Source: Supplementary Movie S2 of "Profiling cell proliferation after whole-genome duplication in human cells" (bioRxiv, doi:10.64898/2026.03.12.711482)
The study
The authors induce whole-genome duplication (WGD) in human colorectal near-diploid HCT116 cells, film them for about 6 days, and trace individual lineages by hand, scoring cell fates and mitotic patterns. Cells were arrested in mitosis with nocodazole (4 h), shaken off, then treated with cytochalasin B (2 h) to make cytokinesis fail. WGD-induced cells are recognised by having two nuclei in the first cell cycle.

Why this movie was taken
It is the entire view of one culture, from one of three independent experiments (Movies S1-S3). Cells stably express histone H2B-mCherry, marking interphase nuclei and mitotic chromosomes (apparently the magenta); the grey channel is probably transmitted light, which the paper does not state. Single stitched panel of many tiles, 1 cm × 1 cm, 20x objective, 2 h per frame, 78 frames. Imaging began 12.5 or 13 h after WGD induction. No clock or scale bar is visible in the two frames checked. The paper does not identify the dark spots.

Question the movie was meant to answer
How does cell number change over several days after WGD, and how does this compare between starting cells across the culture?

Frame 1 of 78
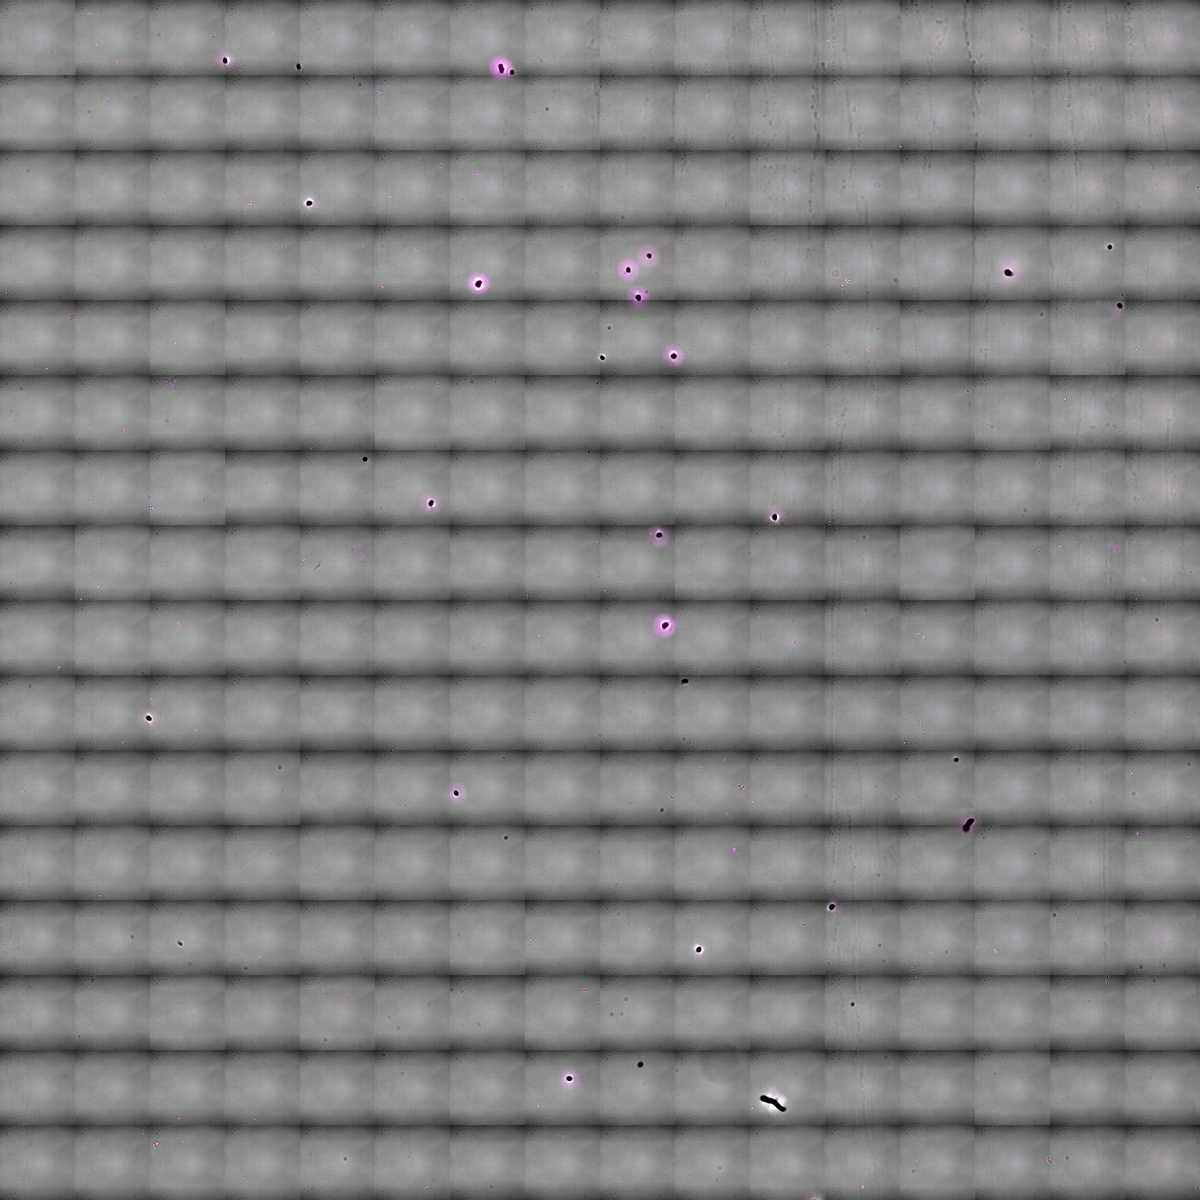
These HCT116 colorectal cancer cells are beginning life with doubled genomes. Normally a near-diploid cell copies its DNA and centrosomes once, segregates the chromosomes on a bipolar spindle, and splits by an actomyosin ring. Here nocodazole held cells in mitosis and cytochalasin B then blocked actin-driven cleavage, so a successful induction leaves one tetraploid cell with two nuclei and, as known from other work, twice the usual centrosomes. Those extra centrosomes can build multipolar spindles that scatter chromosomes unevenly, while p53, functional in HCT116, can arrest or kill the cell. The experiment asks how these risks play out: which founders multiply, which stall or die, and how unequal their families become.

About half a day after induction, the population is very sparse. H2B-mCherry marks chromatin as tiny isolated points or loose small groups, most separated by wide empty substrate, so each founder has room to grow and its lineage should be traceable. No dense colonies exist yet. At this scale I cannot tell two nuclei from one, nor interphase from mitosis. The few large dark bodies, some with a bright halo, span many cell widths and are probably clumps or debris rather than single cells, so I would not count them as founders.

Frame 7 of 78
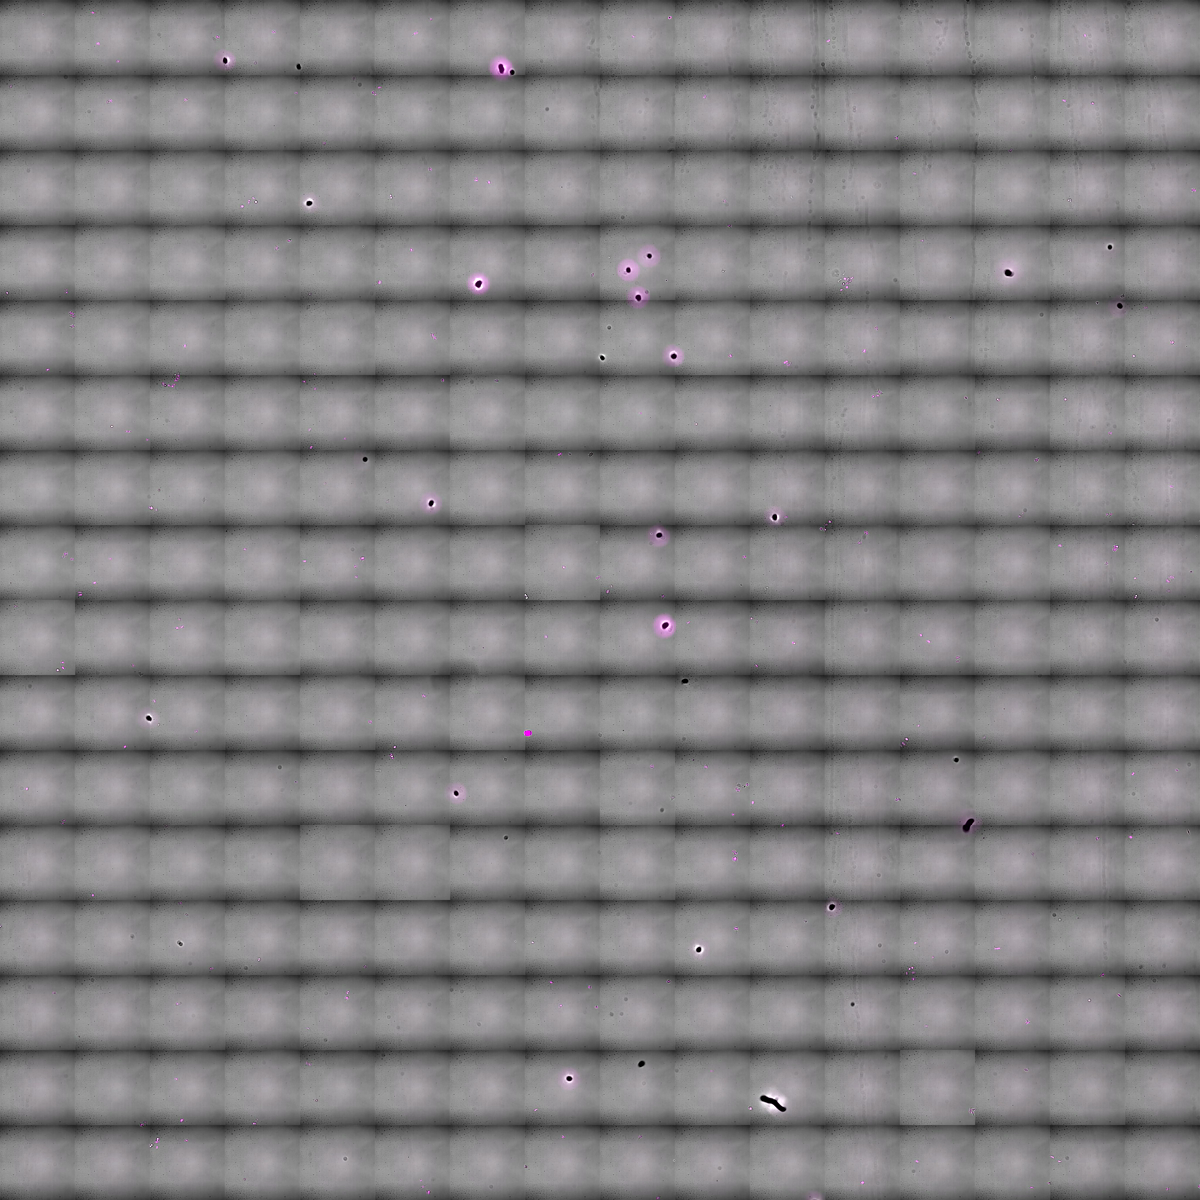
The founders have probably entered and passed through their first mitoses as doubled cells. About 25 h after induction, roughly one HCT116 cycle, H2B-mCherry points are more numerous, and several places that held one or two now hold loose groups of a few. This gain builds gradually and in scattered spots, as expected if each founder replicates its DNA and divides on its own schedule. Groups of more than two could come from multipolar division on extra centrosomes, from fragmented nuclei, or from neighbours drifting together; I cannot separate these here. Some of the gain may also be chromatin becoming bright enough to see, since condensed mitotic or dying chromatin concentrates H2B. Large areas remain empty, so expansion is only starting.

The large dark bodies neither move nor multiply in 12 h, which supports leaving them out as founders. One very bright body appears in widely separated places from one time point to the next, so it is probably floating debris or a dead clump rather than a growing colony.

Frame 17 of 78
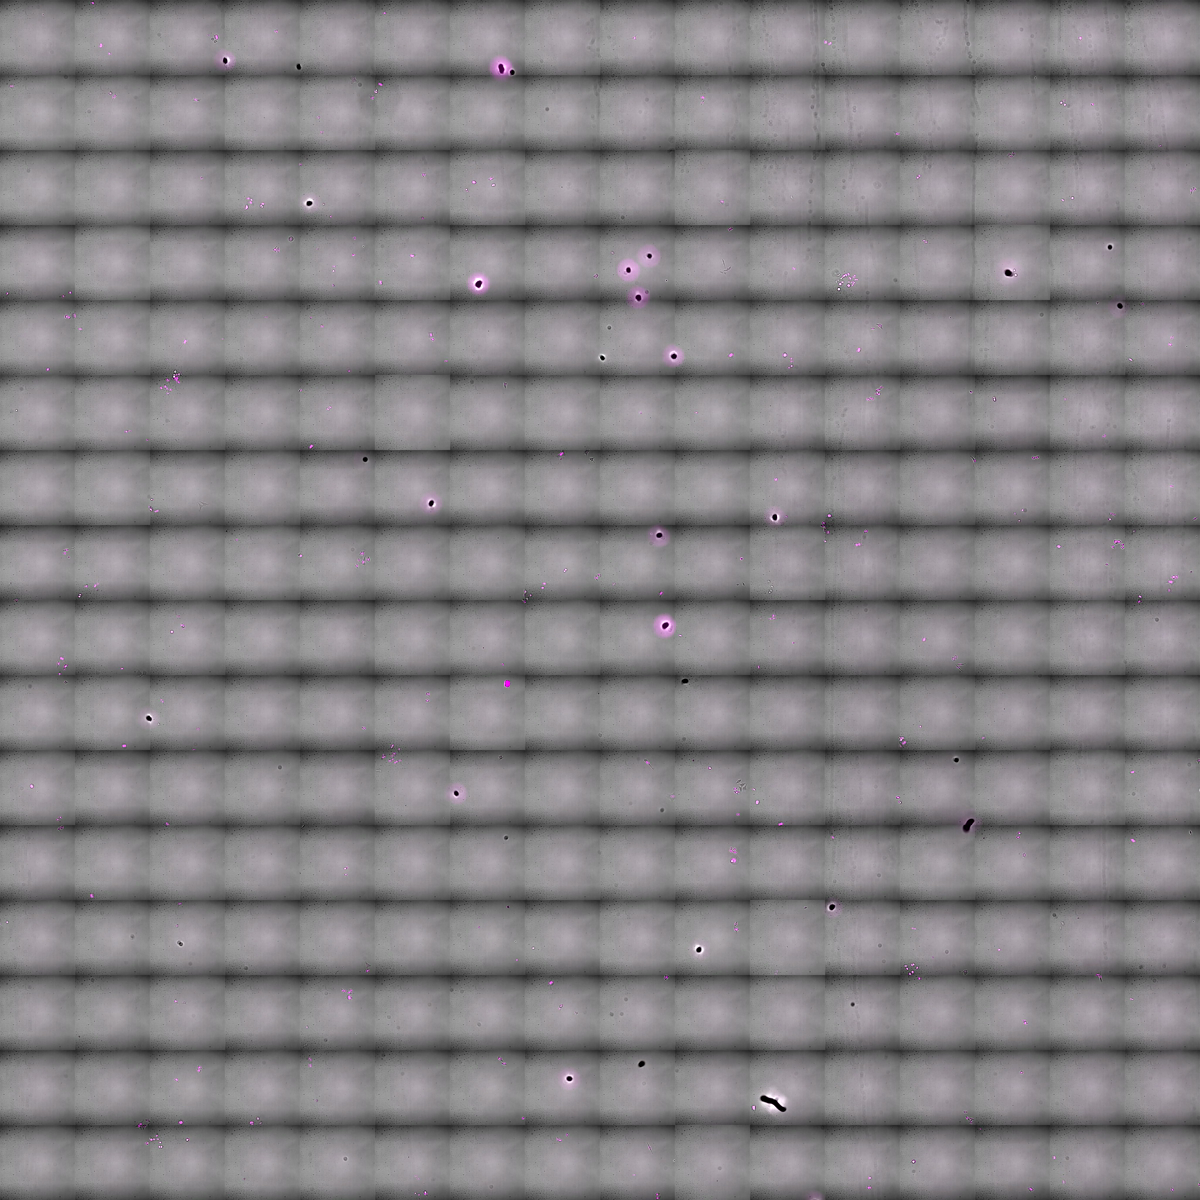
The lineages are starting to diverge in size. By about 45 h after induction, enough time for roughly two HCT116 cycles, several places that held a few H2B-mCherry points now hold loose clusters of perhaps five to a dozen or more, while many others still show only one or two. The clusters enlarge gradually where they already stood, so local division explains them better than migration toward one another.

Large clusters probably began as several neighbouring founders, or include cells that escaped WGD and kept cycling as near-diploids; fast tetraploid families are also possible. The places that have not grown could hold p53-arrested cells, slow cyclers, or families losing daughters after multipolar mitoses. Points are too small here to distinguish these or to score deaths.

Most substrate is still empty, so crowding is unlikely to cause the inequality. The very bright body shifts in occasional jumps without multiplying, as expected of a loosely attached clump.

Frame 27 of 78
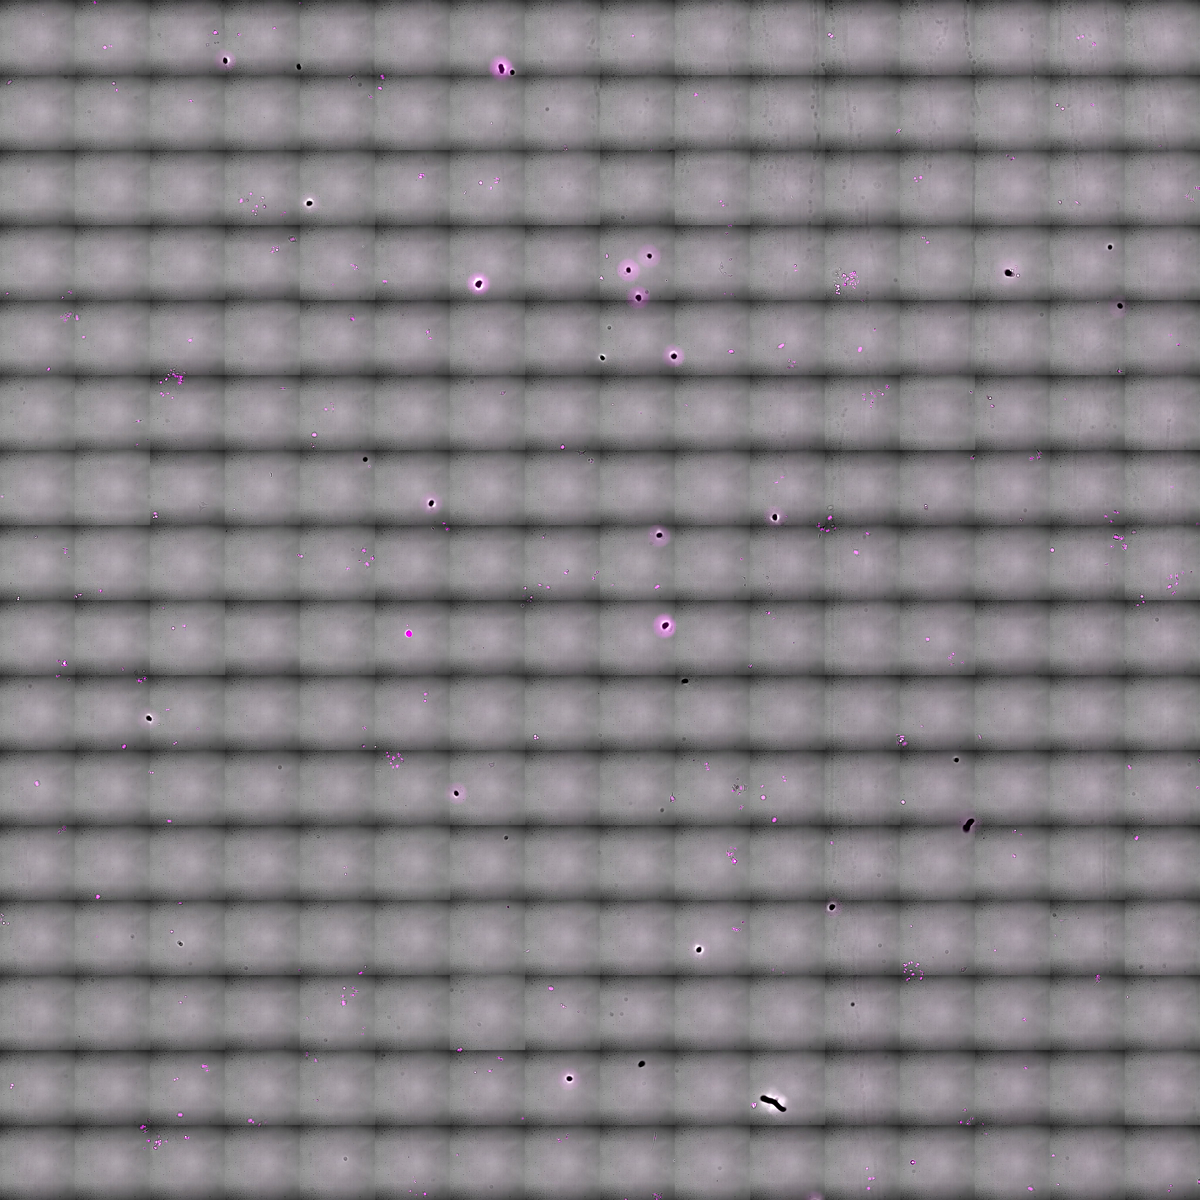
The culture now shows two behaviours: some families keep dividing, while many solitary cells grow without dividing. By about 65 h after induction, H2B-mCherry in the densest cluster covers about two thirds more area than at 45 h, with nuclei packed in place, so daughters are staying near their parents. Many other sites still show one to a few points after 20 h, roughly another HCT116 cycle.

Many of those few-celled sites are not idle. Their nuclei enlarge and brighten step by step, and conspicuously large ones have at least doubled in number. One-way growth over many time points is hard to blame on focus or a brief mitosis; it fits cells that grow, and probably replicate DNA, without dividing. In other work HCT116 cells made tetraploid pass the first G1 and arrest after a later aberrant mitosis (PMC8881269), and extra centrosomes can activate p53 through the PIDDosome (PMC5287111); neither is resolvable here.

At about 61 h two pairs of small nuclei appear near each other on substrate that was empty a few hours before, and stay. They probably settled from detached cells, so a site need not mark an original founder. The very bright body again travels many cell widths, as a floating clump would.

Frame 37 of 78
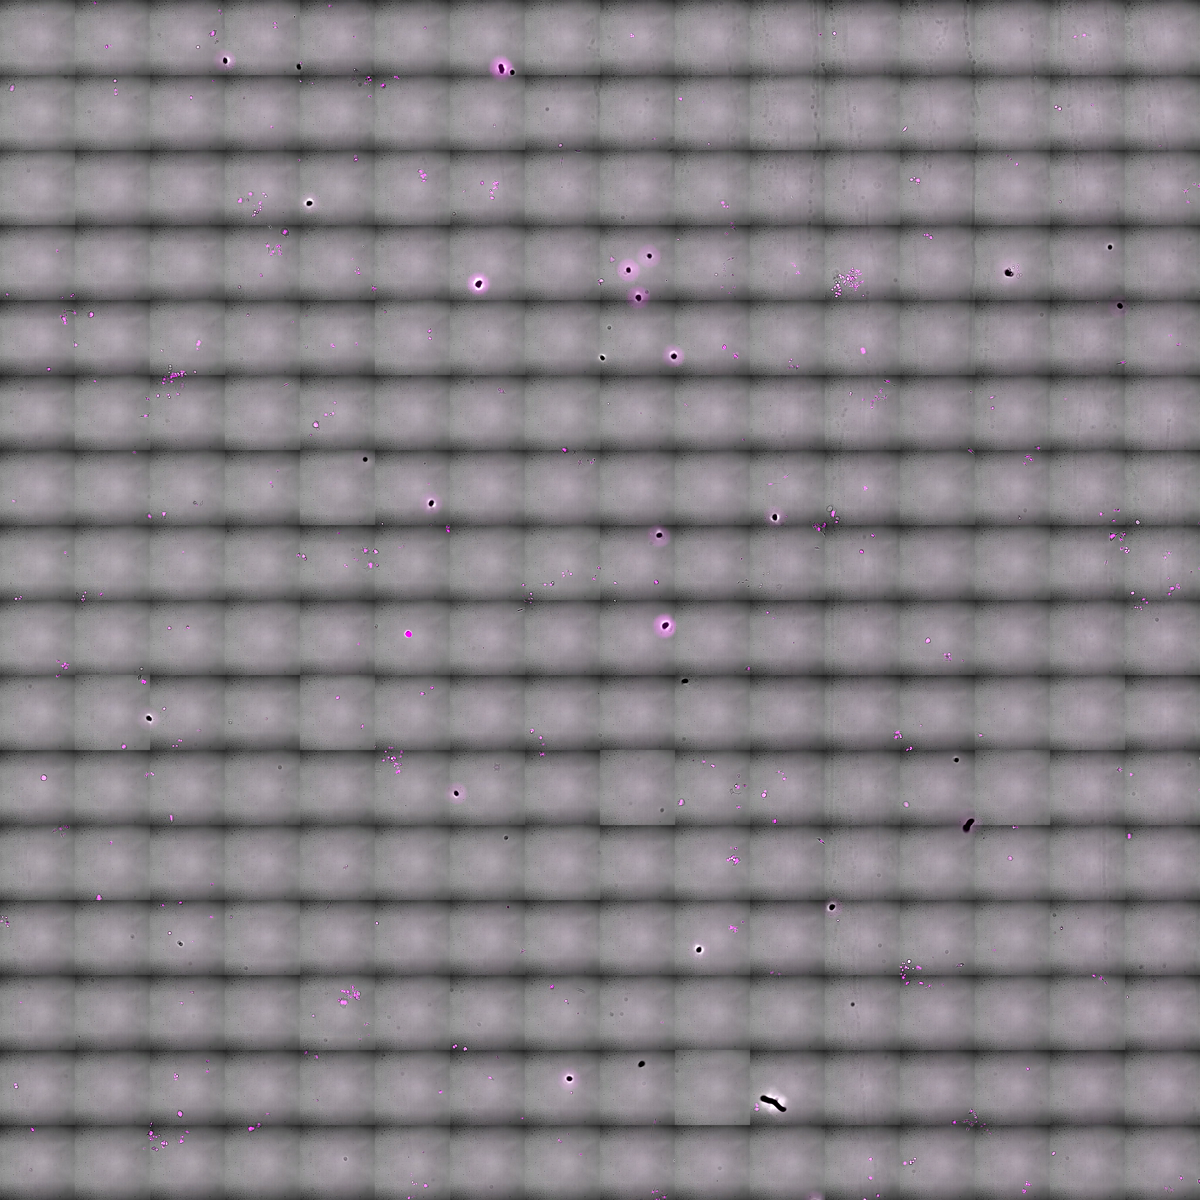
By about 85 h after induction the gap between families is widening, between cells that multiply and cells that only enlarge. H2B-mCherry in the densest colony covers about 70% more area than at 65 h, spreading outward from where it stood, so daughters are being born and staying near their parents. The two pairs that settled at about 61 h have each become about four small nuclei, a doubling within roughly a day.

Elsewhere many sites still hold one to a few points, and their nuclei keep growing: conspicuously large ones have about doubled in number again. Some are now several times the area of their neighbours' nuclei. This fits repeated DNA replication without division, though DNA content is not measured. One early leader of about a dozen nuclei has hardly added any, while several of its nuclei have become larger.

At least one loose group of about eight nuclei now shows fewer. Deaths after uneven chromosome segregation could cause this, but so could dispersal or loss of focus. Pale rounded bodies in some colonies are mitotic or dying cells. The very bright body has stayed put and does not multiply. Ample open substrate remains, so crowding cannot explain the inequality.

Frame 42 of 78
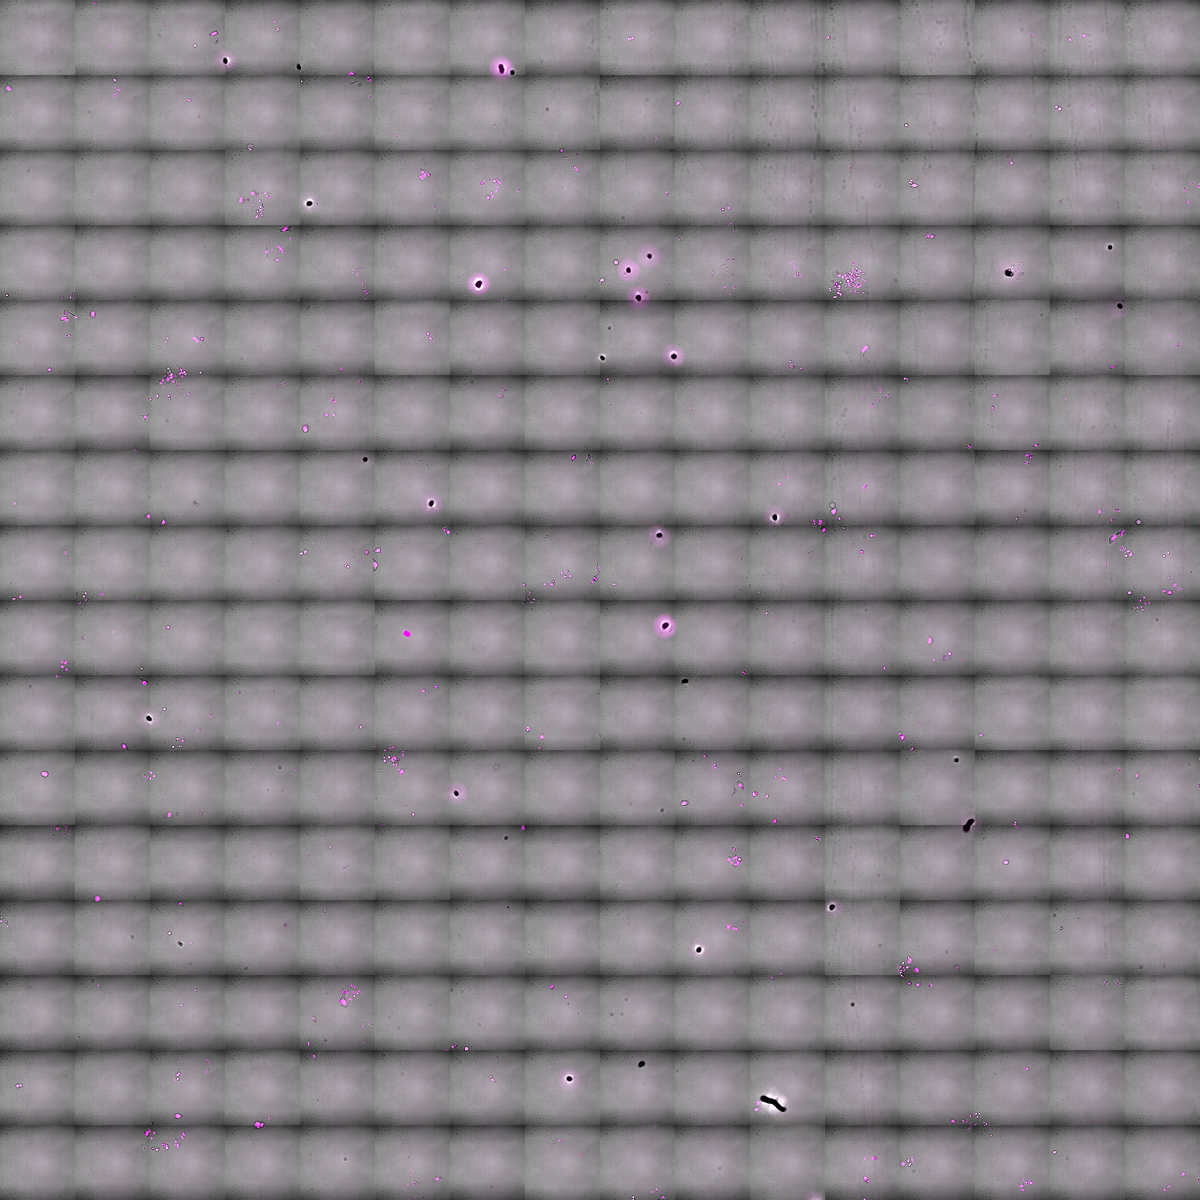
The dividing families keep growing over these 10 h, to about 95 h after induction, although this is less than one HCT116 cycle. H2B-mCherry in the densest colony covers about a fifth more area, so unsynchronised births are continuing there. One small compact group opens from a tight rosette of five or six nuclei into a rounder island of about eight. The added nuclei fit division with daughters spreading around their parents, as does a second small family that extends into a crescent with extra nuclei. The two late-settled families each add about one.

Elsewhere, pairs and solitary cells largely persist in place, many with nuclei still enlarging, which extends the picture of arrest or of growth without division. A few loose groups show fewer points than before. Attrition after faulty mitoses is plausible, but weak points also come and go with focus and local background, so I would not score these as deaths. Some isolated cells shift by a few nuclear widths, so migration can blur who belongs to which small family. The very bright body hardly moves, supporting the idea that it has settled.

